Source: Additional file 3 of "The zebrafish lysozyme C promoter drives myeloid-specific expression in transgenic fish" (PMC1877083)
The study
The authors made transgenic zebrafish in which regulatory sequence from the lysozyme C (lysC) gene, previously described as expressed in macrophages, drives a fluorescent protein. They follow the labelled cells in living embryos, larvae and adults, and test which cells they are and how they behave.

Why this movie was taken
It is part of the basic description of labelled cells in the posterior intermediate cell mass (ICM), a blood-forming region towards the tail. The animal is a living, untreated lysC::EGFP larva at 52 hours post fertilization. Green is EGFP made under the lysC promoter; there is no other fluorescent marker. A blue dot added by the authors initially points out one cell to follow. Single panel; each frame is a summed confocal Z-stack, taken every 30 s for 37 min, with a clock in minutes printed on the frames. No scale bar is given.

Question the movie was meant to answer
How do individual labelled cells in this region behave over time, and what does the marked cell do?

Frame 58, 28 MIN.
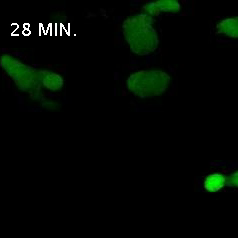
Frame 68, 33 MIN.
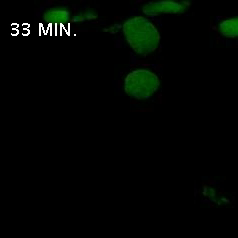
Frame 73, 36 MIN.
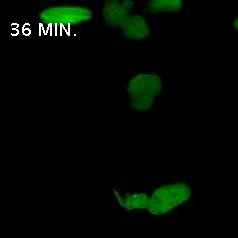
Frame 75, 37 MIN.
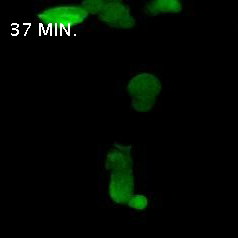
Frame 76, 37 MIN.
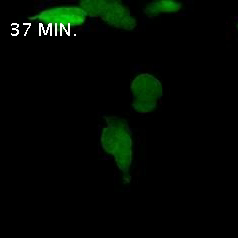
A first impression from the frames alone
A labelled cell enters near the exit point and passes through the vacated home position. Seen: the brightest cell stays near one place for about 24 min and its last bulb disappears at the far edge by about 29 min. At 33-34 min a cell enters close to that point, moves inward, turns, and at 37 min lies across the site the first cell had occupied. The return path is displaced from the outward one. Inference: this goes beyond a possible return of the same cell. It raises the idea of a preferred site or a looped patrol, with an excursion of roughly 10 min. Coincidence or a shared tissue gap is possible, and the newcomer does not stop at the old site before the movie ends.

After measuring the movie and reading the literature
A passing blood cell crosses a vacated spot
In a living zebrafish tail, one glowing immune cell left its place of 24 minutes, and about 12 minutes later a glowing cell that had risen into view from another depth crossed that spot without stopping, a single event that chance explains well enough.

The question is whether a lysC-labelled cell in the unwounded tail blood-forming region has a place it goes back to. Two tests would be needed: following one cell without a break, and counting revisits over many sites. Neither can be run on this movie, which holds one departure and one crossing in one animal.

The event itself is real. The brightest cell keeps its place until about 24 min, moves up and right with a bulbous projection and leaves over the right edge at 29 min. The lower-right region is then empty for frames 60-67. From frame 68 a labelled cell runs left along a lower route, turns up, covers 77% of the old footprint and half a minute later 33%, still moving.

The entry was misdescribed. The first trace lies inside the field with the edge columns essentially dark, so the cell rose from another depth, about 28 px from the exit. Nor was the corner peculiar to the first cell: another labelled cell lay there at the start and left by the same edge, and 98% of the newcomer's first patch falls on that earlier cell's footprint. All three passages in the lower right thus used this corner. That goes some way against pure chance and allows a shared route, but no tissue marker was imaged.

Identity stays open. Summed brightness is similar (139k and 123k), but the newcomer is dimmer per pixel and ruffled. Depth and shape could give either pattern.

Preference is the weakest claim. Randomly placed copies of three tracks from this field pass within 20 px of the old centre in 20%, 16% and 10% of placements; from the newcomer's real start with random heading, 41% do. The actual pass was closer than most (1.2 px; 9.5-23% come within 10 px), yet a single event noticed afterwards at these rates is weak evidence. The other long-held site emptied in the movie, the dim one at left, was not re-crossed through the end.

The paper uses this movie only to show a dividing cell. Its nearest result is Fig. 6B, a continuously tracked cell revisiting a wound in an older larva; the three wound movies are one acquisition. Photoconversion work reports that a minority of caudal neutrophils leave, and a review holds that neutrophils do not follow predetermined tissue paths. My limited searches found no test of single-site return here.

Verdict: a real single crossing; the preferred-site and patrol readings are unsupported, and cause and cell identity are untested.

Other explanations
(1) Identity, same cell returned: about 35%. For: summed signal of the moving leaver is 139k (SD 6k), of the newcomer 123k (SD 20k), 130-138k in frames 71-74; left-hand migrants are about 87k. Against: the newcomer is dimmer per pixel (mean 76 vs 96; 95th percentile 120 vs 168) and ruffled, not smooth; depth and shape could cause both. Compatible with a chance crossing.
(2) A different cell, including the early lower-right one: about 65%. For: same corner, and mean brightness 61 nearer to the newcomer's; its sum of 86k is a lower limit because the edge clips it. Not separable.
(3) Shared gap or vessel edge contributing: about 30%. For: three passages over one corner. Against: the leaver and newcomer take separate routes; the upper-left early and late tracks overlap little (a late cell covered at most 13% of the early spot); no tissue marker.
(4) Preferred site or looped patrol: about 5%. Against: no dwell, 1 event, the other vacated site not revisited (0 of 1), chance 10-41%.
(5) Artefact (splice, drift, bleaching): under 2% (neighbouring cells keep their places).

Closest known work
Nearest, opened: PMC1877083 Fig. 6B / file 8, a lysC-labelled cell tracked continuously as it leaves a wound, revisits it and goes back to the vein. Same reporter family and a looped path; here no wound, younger animal, broken track. PMC10427629 (opened, passages): photoconverted neutrophils; 10.3% of CHT-derived cells had left the region after 10 h, and at 72 h 12 of 24 remained; no single-site revisiting in the passages read. PMC12140350 (opened, passages): pioneer neutrophils deform a soft interface and trailing cells move faster; shared paths, not site return. PMC9038224 (opened, passages): review saying neutrophils do not follow predetermined tissue paths. Abstracts only: PMC12889812, PMC12307229, PMC3413999. What is left as new: one anecdotal crossing in unwounded ICM, with no established meaning.

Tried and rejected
Brightness and texture as identity tests: summed signal leans to the same cell, per-pixel signal leans away, texture does not discriminate (0.11 vs 0.10); undecided. Search for a hidden link in frames 60-67: zero, with the dim left cell as positive control followed down to maxima of 5-6 (frames 40-42) before it too reads zero; a cell below the display black level or outside the stack would be missed. Visit counting in S8: 17% of pixels outside the vessel strip had two or more visits, concentrated at the wound, so not a control for an unwounded site. S7-S9 rejected as three replicates.

